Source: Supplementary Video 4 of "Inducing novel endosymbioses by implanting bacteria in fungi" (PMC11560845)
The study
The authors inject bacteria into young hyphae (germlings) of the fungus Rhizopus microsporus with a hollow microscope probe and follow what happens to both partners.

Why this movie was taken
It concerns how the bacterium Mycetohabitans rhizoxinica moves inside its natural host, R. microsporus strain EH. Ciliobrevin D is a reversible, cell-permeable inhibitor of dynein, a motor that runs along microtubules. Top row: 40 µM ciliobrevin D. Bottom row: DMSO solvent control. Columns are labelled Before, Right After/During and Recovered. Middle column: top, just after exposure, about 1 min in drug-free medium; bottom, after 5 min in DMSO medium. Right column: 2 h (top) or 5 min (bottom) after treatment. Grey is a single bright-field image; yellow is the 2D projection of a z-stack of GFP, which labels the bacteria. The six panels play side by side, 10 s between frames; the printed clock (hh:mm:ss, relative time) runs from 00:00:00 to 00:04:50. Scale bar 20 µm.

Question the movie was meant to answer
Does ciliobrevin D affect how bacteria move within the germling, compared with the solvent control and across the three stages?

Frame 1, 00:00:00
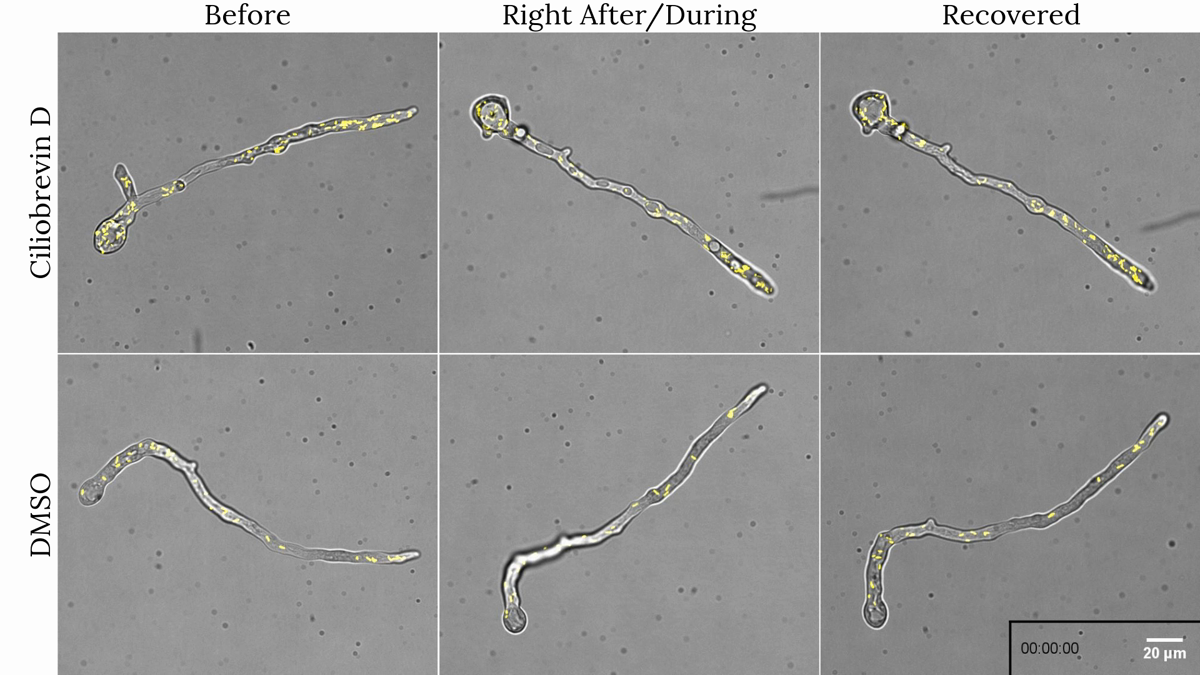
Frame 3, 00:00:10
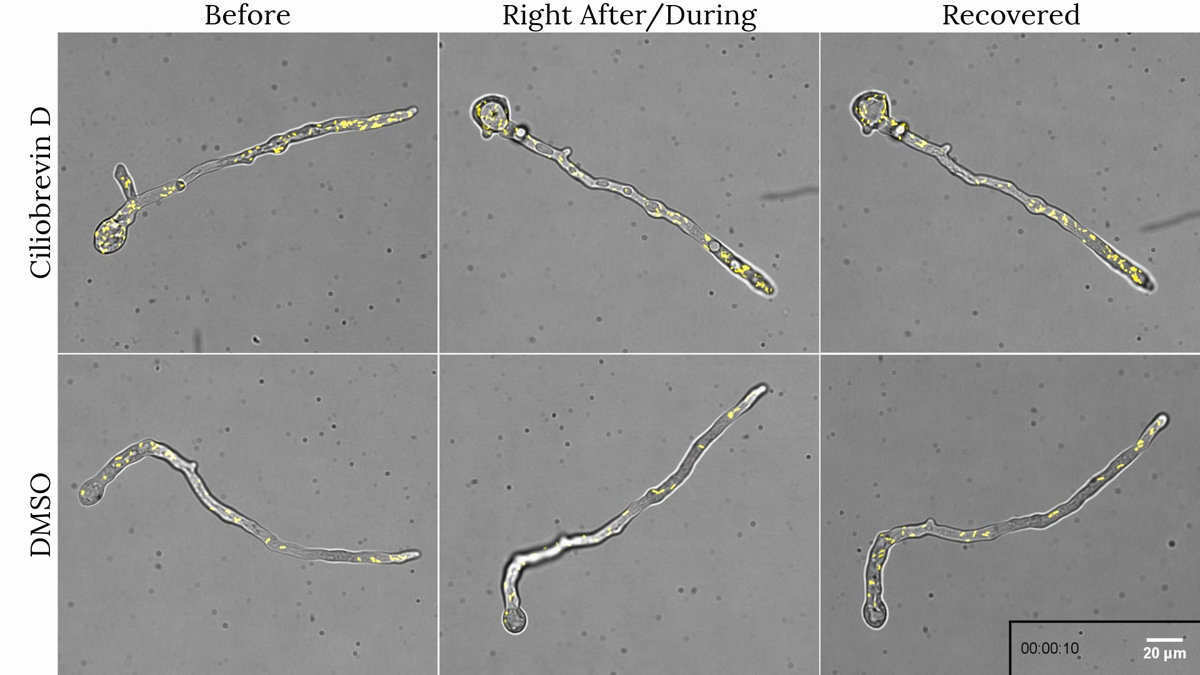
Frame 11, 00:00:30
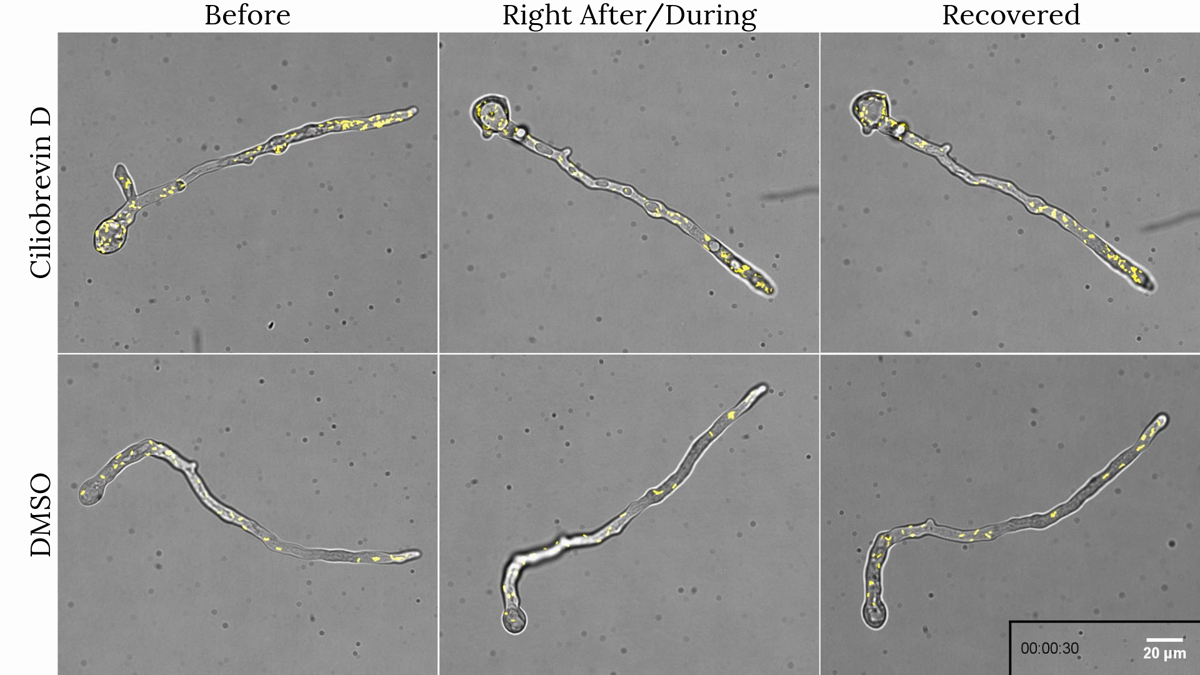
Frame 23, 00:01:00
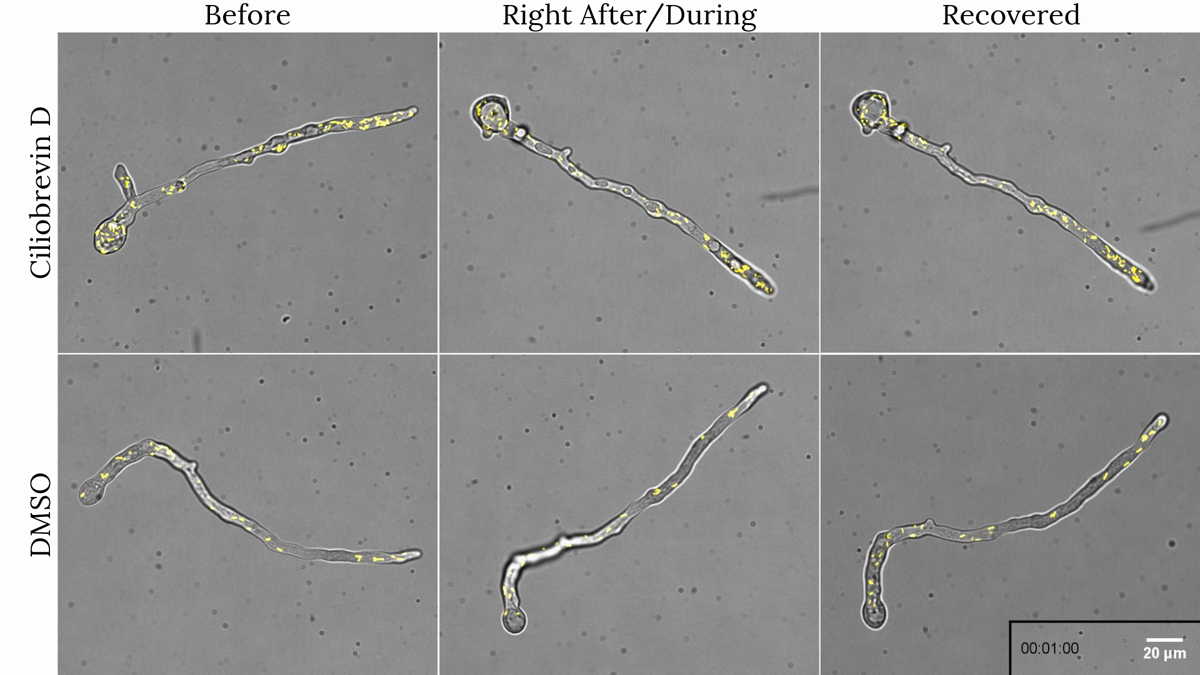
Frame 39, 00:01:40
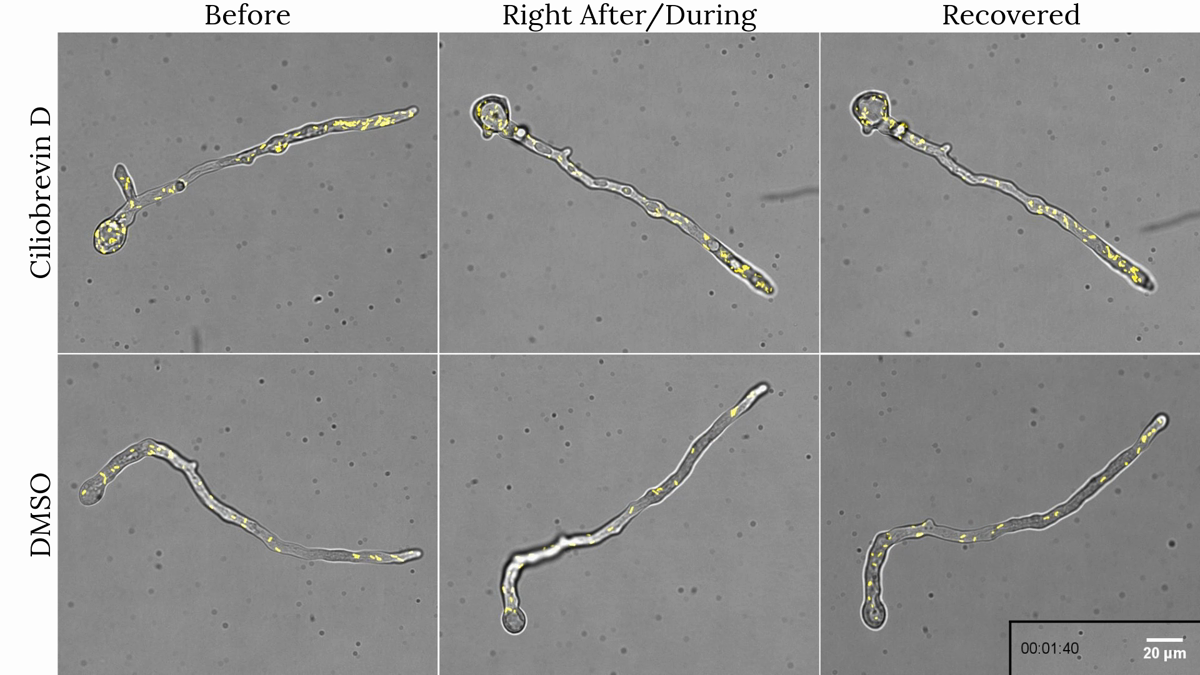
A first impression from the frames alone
Ciliobrevin D stops local jostling as well as long transport, so the cytoplasm itself may have stiffened. Seen: rods keep position and tilt in both spore and tube. Bacterial overlap in the notes is about 95% over 10 s and 86% over 60 s, against 74% and 52% before the drug, and DMSO causes no such loss. Known: dynein drives directed cargo movement along microtubules, and small rotations of a micrometre-sized body could also come from active stirring of the cytoplasm. Inference: losing even rotation suggests loss of active stirring, a gel-like cytoplasm, lower energy supply, or bacteria tethered to stalled motors. A simple block of spore-ward hauling would not predict it. Alternatives are general stress from drug handling, or crowding by the vacuole-like bodies in this stage.

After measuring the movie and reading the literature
Dynein drug stops bacterial jiggling as well as travel
In the one fungal germling filmed after a dynein-blocking drug, bacteria almost stopped both travelling and jiggling on the spot and regained movement two hours later; the contents of the tube could still shift as a mass, so a completely rigid interior is unlikely, but the cause is untested.

No test of cause was possible: the movie has no inert tracer, labelled microtubules or energy readout, and only one germling was filmed after the drug. What follows is therefore mostly description.

Bacteria inside Rhizopus germlings normally travel and also rock on the spot. In the treated germling (1 of 1) both almost cease. Rods move a median of 0.14 pixel and tilt 1.5 degrees in 10 s, against 0.61 pixel and 6.5 degrees in the same germling two hours later, and 0.75-0.98 pixel and 8-9 degrees in three DMSO panels. Overlap of the bacterial masks agrees at three thresholds. Drift, saturation and repeated frames do not account for it. The 'before' panel shows a different germling, so after versus recovered is the fair comparison.

The first reader inferred a stiffened cytoplasm. The evidence is divided. Fine bright-field fluctuation in the tube is lower than after recovery, though over the whole hypha it is barely below one recovered and two DMSO panels. Granules in the spore's central body keep dancing, more than after recovery, but they may lie in vacuole sap and say little about cytosol. Between 140 and 170 s the vacuoles in mid-tube slide 2-3 um and deform while dust stays fixed. A rigid gel throughout would not do this; a soft plug might.

I first read that slide as vacuoles passing anchored bacteria. Counting does not support it: of six blobs tracked in the sliding zone, two stayed within 0.7 pixel, one moved about 1 pixel, and three were carried further. Two rods I had cited were outside the zone. Anchoring is therefore left at 10%.

The account needing least is that motor activity feeds both local stirring and transport. In Ustilago, random organelle motion needs ATP, microtubules and motor-borne endosomes, and stiffening was tested there and found minor. Ciliobrevin stops organelles in both directions in neurons, with off-target effects open. Stress or energy loss is the strongest rival, since swollen vacuoles mark this stage and the DMSO panel is not a matched washout. Vacuoles alone are unlikely: bacteria move in vacuole-rich untreated hyphae.

The paper reports arrest of transport and recovery; the tables list the drug and the reporting summary page viewed gives no replicate number for it. What is added here is a measured loss of jostling in one germling. Bacterial-size beads filmed beside bacteria during the drug would decide between loss of stirring and stiffening.

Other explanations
(a) General stress or energy shortage, about 25%. For: swollen vacuole-like bodies are seen only in this stage; ATP loss freezes fungal organelles. Against: DMSO medium does not stop movement, but that panel is no matched washout and shows other germlings.
(b) Stiffer cytoplasm, about 15%. For: rods and tube texture both nearly still between 10-s frames; some bacteria slide together with vacuoles as a soft plug could. Against: a rigid gel throughout would not let vacuoles slide 2-3 um and deform. Dancing spore granules do not count against it if they lie in vacuole sap.
(c) Vacuole crowding alone, about 7%. Against: untreated vacuole-rich hyphae in Video 2 have moving bacteria.
(d) Imaging artefact, about 3%. Against: granules, floating particle and vacuoles change between frames; drift 0.5 px or less; saturation under 0.4%.

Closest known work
PMC4895713 (opened) is nearest: in Ustilago, random organelle motion needs ATP, microtubules and endosome traffic; stiffening was tested and found minor. Same: loss of local random motion when motor traffic stops. Different: host organelles, genetics/benomyl/CCCP. Left as new: the measured loss of jostling of a bacterium inside a fungus after ciliobrevin, in one germling. PMC4491617 (opened): bidirectional, reversible arrest in neurons, off-target effects open. PMC10939199 (opened in part): active diffusion in mammalian cells. PMC4850707 (listing only): acid-driven solid-like cytoplasm. Source PMC11560845 (opened): transport arrest and recovery only.

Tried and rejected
My first claim that vacuoles slide past anchored bacteria: withdrawn as a main claim after counting (2 of 6 stayed; two of the rods I had cited lay outside the slide). Local bright-field tracking at each blob underestimated the slide (0 to -2 px, a check, vs -3.5 to -5 along the tube axis), so blob-by-blob decoupling is not established. Frame 61 half-step is a video transition in all panels. Automatic dark-spot tracking failed. Long-lag bright-field change is dominated by the slide. Whole-hypha 10-s bright-field change did not show a clear drop against every control (after 43, recovered 57, DMSO 46-83; correlation 0.989 vs 0.987 in one DMSO panel), which weakens a claim that host motion in general stopped; the drop is seen in the tube region of the same germling. Before vs after is not a same-cell comparison.

